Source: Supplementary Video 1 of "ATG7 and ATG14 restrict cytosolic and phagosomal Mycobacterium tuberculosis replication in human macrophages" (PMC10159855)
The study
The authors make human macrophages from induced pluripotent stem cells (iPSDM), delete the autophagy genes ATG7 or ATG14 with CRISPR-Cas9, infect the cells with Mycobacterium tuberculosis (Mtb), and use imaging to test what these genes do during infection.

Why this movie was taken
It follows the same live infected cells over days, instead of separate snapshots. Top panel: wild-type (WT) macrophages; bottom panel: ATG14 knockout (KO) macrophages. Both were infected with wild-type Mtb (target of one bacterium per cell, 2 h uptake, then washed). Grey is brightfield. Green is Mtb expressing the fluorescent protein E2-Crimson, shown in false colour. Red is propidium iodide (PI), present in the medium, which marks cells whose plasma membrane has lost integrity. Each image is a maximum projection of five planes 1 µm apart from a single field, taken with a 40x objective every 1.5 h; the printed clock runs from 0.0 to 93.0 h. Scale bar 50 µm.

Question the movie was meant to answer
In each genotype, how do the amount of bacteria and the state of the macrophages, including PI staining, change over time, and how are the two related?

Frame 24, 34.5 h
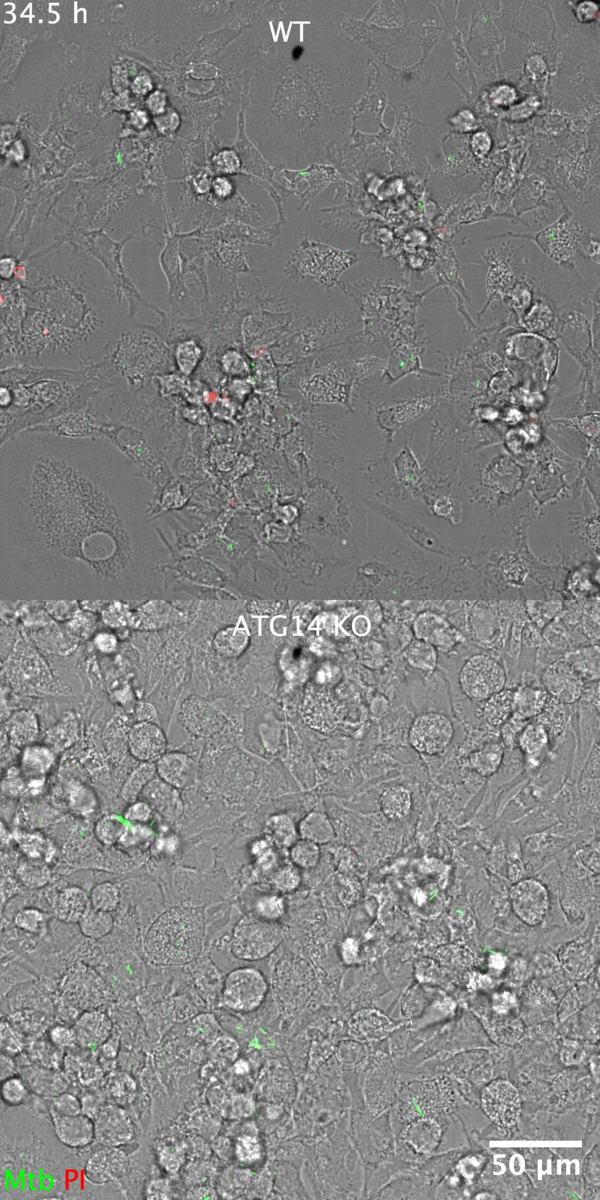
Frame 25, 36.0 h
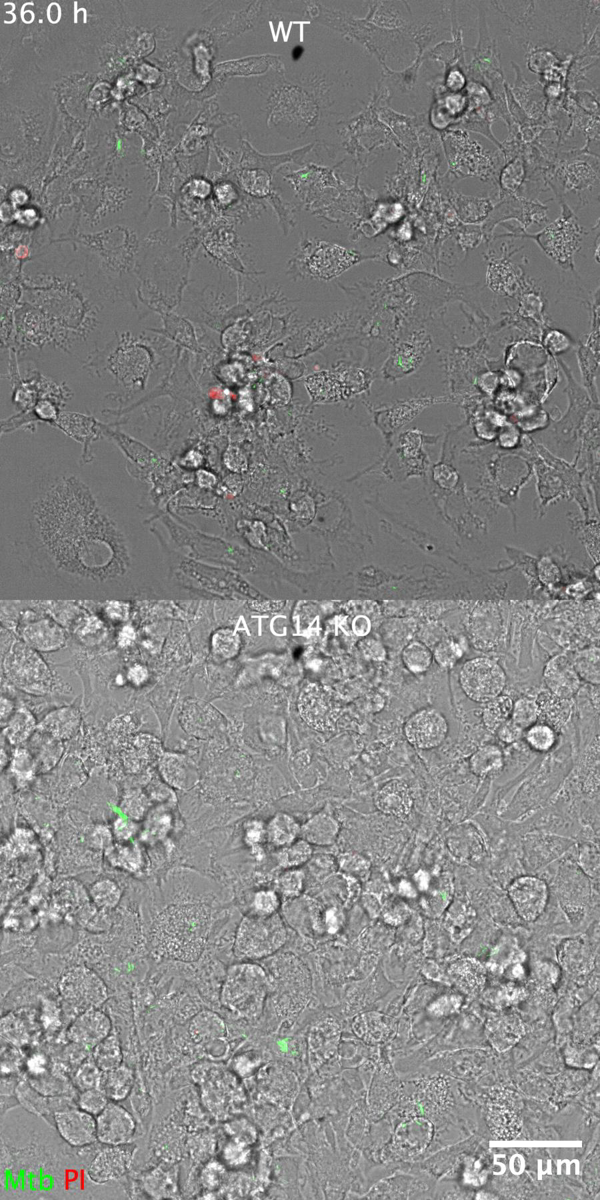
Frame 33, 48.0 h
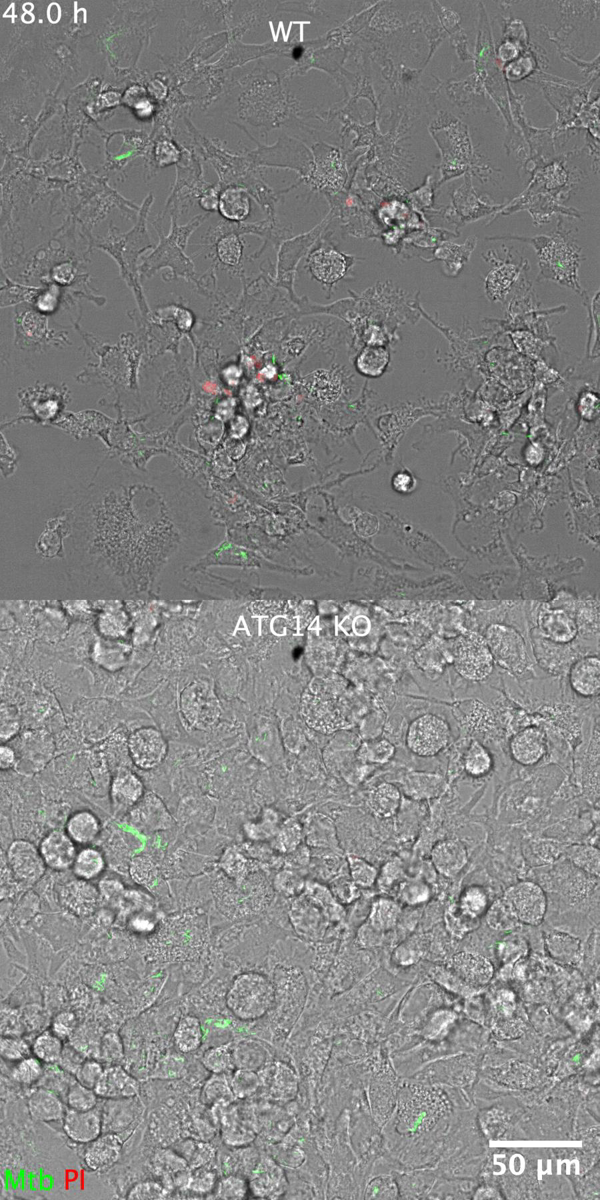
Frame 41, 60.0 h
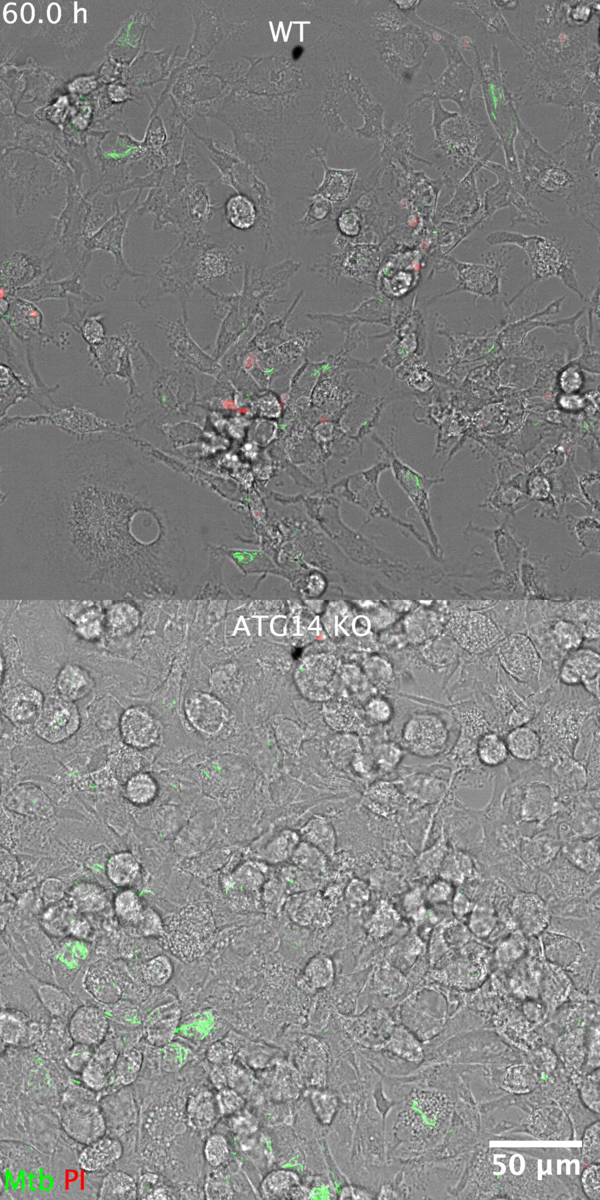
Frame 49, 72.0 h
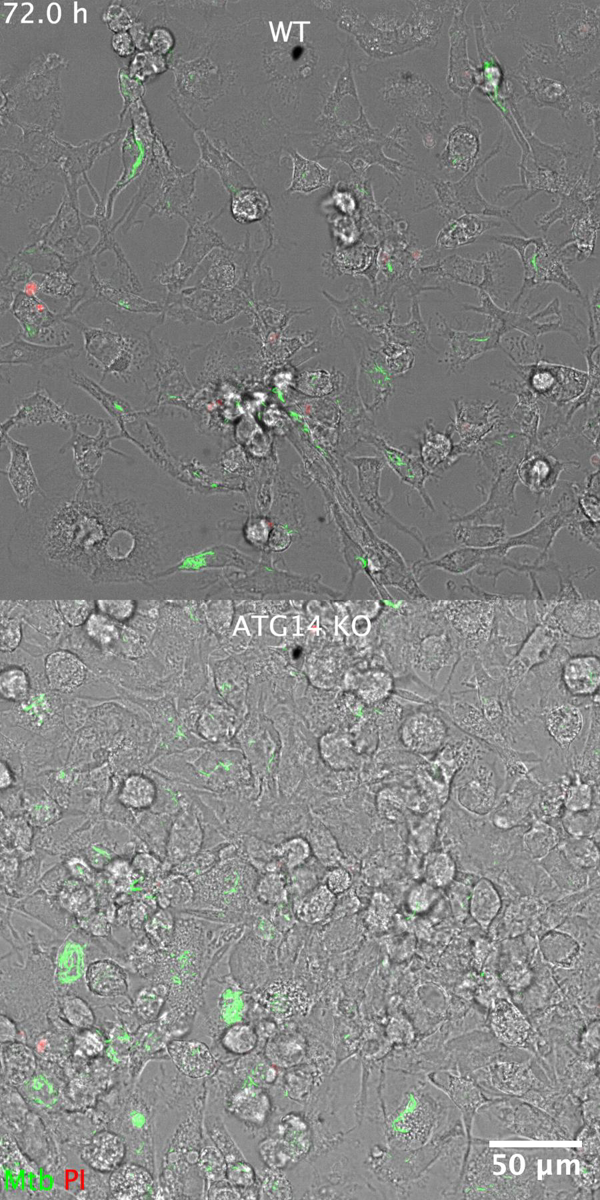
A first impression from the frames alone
An extended Mtb cord seems to be folded and carried off by a macrophage within one frame interval. Seen: a hooked cord stays beside the left-hand cluster from about 34.5 to 54 h. At 55.5 h its site is almost empty and a curled bundle of similar area lies about 50 µm away; it is a compact ring by 57 h. Known: Mtb has no motility that would cover this distance, and replication takes about a day. Inference: a macrophage contracted around the cord or engulfed it, bent it and carried it. The cord would then be a flexible object that hosts reshape, and cord compactness would not measure growth or killing. Identity across the 1.5 h gap is inferred.

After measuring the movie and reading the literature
Tuberculosis cord bends and moves, probably with its macrophage
In one event, a long bundle of tuberculosis bacteria vanished from one place and a bent, compact bundle of similar size appeared about 50 µm away within 90 minutes, probably because the macrophage holding it moved and rounded up, although that cell could not be seen clearly.

Two limits come first. The cell that held the cord could not be outlined at the event, even in a dedicated enlargement, and images are 1.5 h apart. Cause and intracellular location are therefore untested.

What is seen is one event in one KO field. Between 54 and 55.5 h a hooked Mtb cord beside the left-hand cluster vanishes (0.9% of its green remains) and a compact hooked bundle appears 51 µm away, closing into a ring by 57 h. The field did not shift and neighbouring bundles keep their mass. The solidity change exceeds all 195 steps of large objects that stayed in place.

Is it the same cord? Probably (about 88%). Only 2 of 105 KO large-object frames lack a nearby source, this one included; 5 of 100 lack a successor, and only here do loss and gain share an interval. The near-equal signal, which looked persuasive, is weak: stationary bundles vary by a median 12% per step, and this cord itself varied far more over frames 35-37.

The reader proposed contraction around the cord or engulfment. I favour movement and rounding of a macrophage that already held it (about 60%), with new engulfment at 22%. The focus is trackable from frame 20 and grows beside the cluster, uptake was followed by a wash, and PI is absent at the event. The best analogy is one WT macrophage that plainly contains a cord, which curls as the cell forms a rounded end and travels with it. That is one WT cord, and it shows only that bending within a cell can occur. Satellite bacteria do not settle the matter: their offset is not constant and traces of green remain at the old site.

The ring later grew from 504 to 1,454 px in 31.5 h, then fell to about 330 px within 6 h while becoming a bar. Compactness of this bundle thus did not signal arrested growth, and its projected area is not a safe measure of its mass; focus, splitting and real loss cannot be separated. This does not challenge the paper's population curves, which sum area over fields.

Fig. 4d points arrows at this same ring from 70:30 to 91:30, after the event, without discussing shape; Fig. 3 and Extended Data Fig. 5 do not track bundles. The nearest opened paper shows macrophages folding fungal filaments and foresees similar forces on other cargo; Mtb cords in macrophages have been filmed. What remains new is at most one Mtb example. Faster imaging with a membrane dye would separate carriage from engulfment.

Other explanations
1. A macrophage engulfs an extracellular or released cord, folds and carries it (reader's mechanism): about 22%. For: round cells touch the cord; host unresolved, so not excluded. Against: 2 h uptake and wash; growth beside the cluster for over 25 h; no engulfment stage seen; the bundle persists and grows >30 h without PI on it, unlike the rapid death reported after clump uptake.
2. Unrelated bundle enters the thin stack as the cord leaves it: about 12%. For: unexplained losses are not rare (5 of 100 KO, 4 of 40 WT) and signal match is weak evidence. Against: only one other unexplained appearance (2 of 105 including this), and no other interval has both.
3. Passive drag or displacement by neighbours, or a dead host: about 5%. Against death: PI is 0 at the event, and among frames 38-59 only 2 px lie within 25 px of the ring, in frames 49 and 53. PI of 80 px in the region at frame 42 is at least 71 px away, so another object. At frame 61, 14 PI px do adjoin the bundle.
4. Drift, splice, display artefact, bacterial motility: about 1%.

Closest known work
Nearest: PMC8053999 (Bain 2021, opened by keyword). Live imaging shows macrophages fold internalised fungal filaments, some >100 µm, needing actomyosin; the authors note phagocytes may exert analogous forces on other cargo. Same: phagocyte bends a long microbe. Differs: fungus, many events, mechanism tested, folding inhibits growth; here one Mtb bundle, mechanism untested, growth continues.
PMC10581180 (opened by keyword): hyphal folding in phagosomes.
PMC10642369 (opened by keyword): time-lapse of Mtb cords in macrophages, cords modelled as worm-like bundles that press on nuclei. Differs: no passage found on a host bending and carrying a cord.
PMC5319838 (opened by keyword): macrophages internalise Mtb aggregates and infected dead cells, then die.
PMC5350509 (opened by keyword), same type of assay: clumps pass by transfer or efferocytosis, then rapid death (unpublished data there).
Left as new: at most a single Mtb example of a cord bent and relocated, with continued growth. Whole papers and supplementary movies were not read or watched.

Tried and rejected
Conservation of signal as proof of identity: rejected, within ordinary step noise. Satellites as proof that one cell carried everything: rejected, vertical offset varies. Host outline from brightfield: unresolved; green-channel view uninformative because brightfield is mixed in. Drift, splice. Neighbouring bundle as source. Host death as trigger. Genotype claim: not made, one field each, and curling is seen in WT.

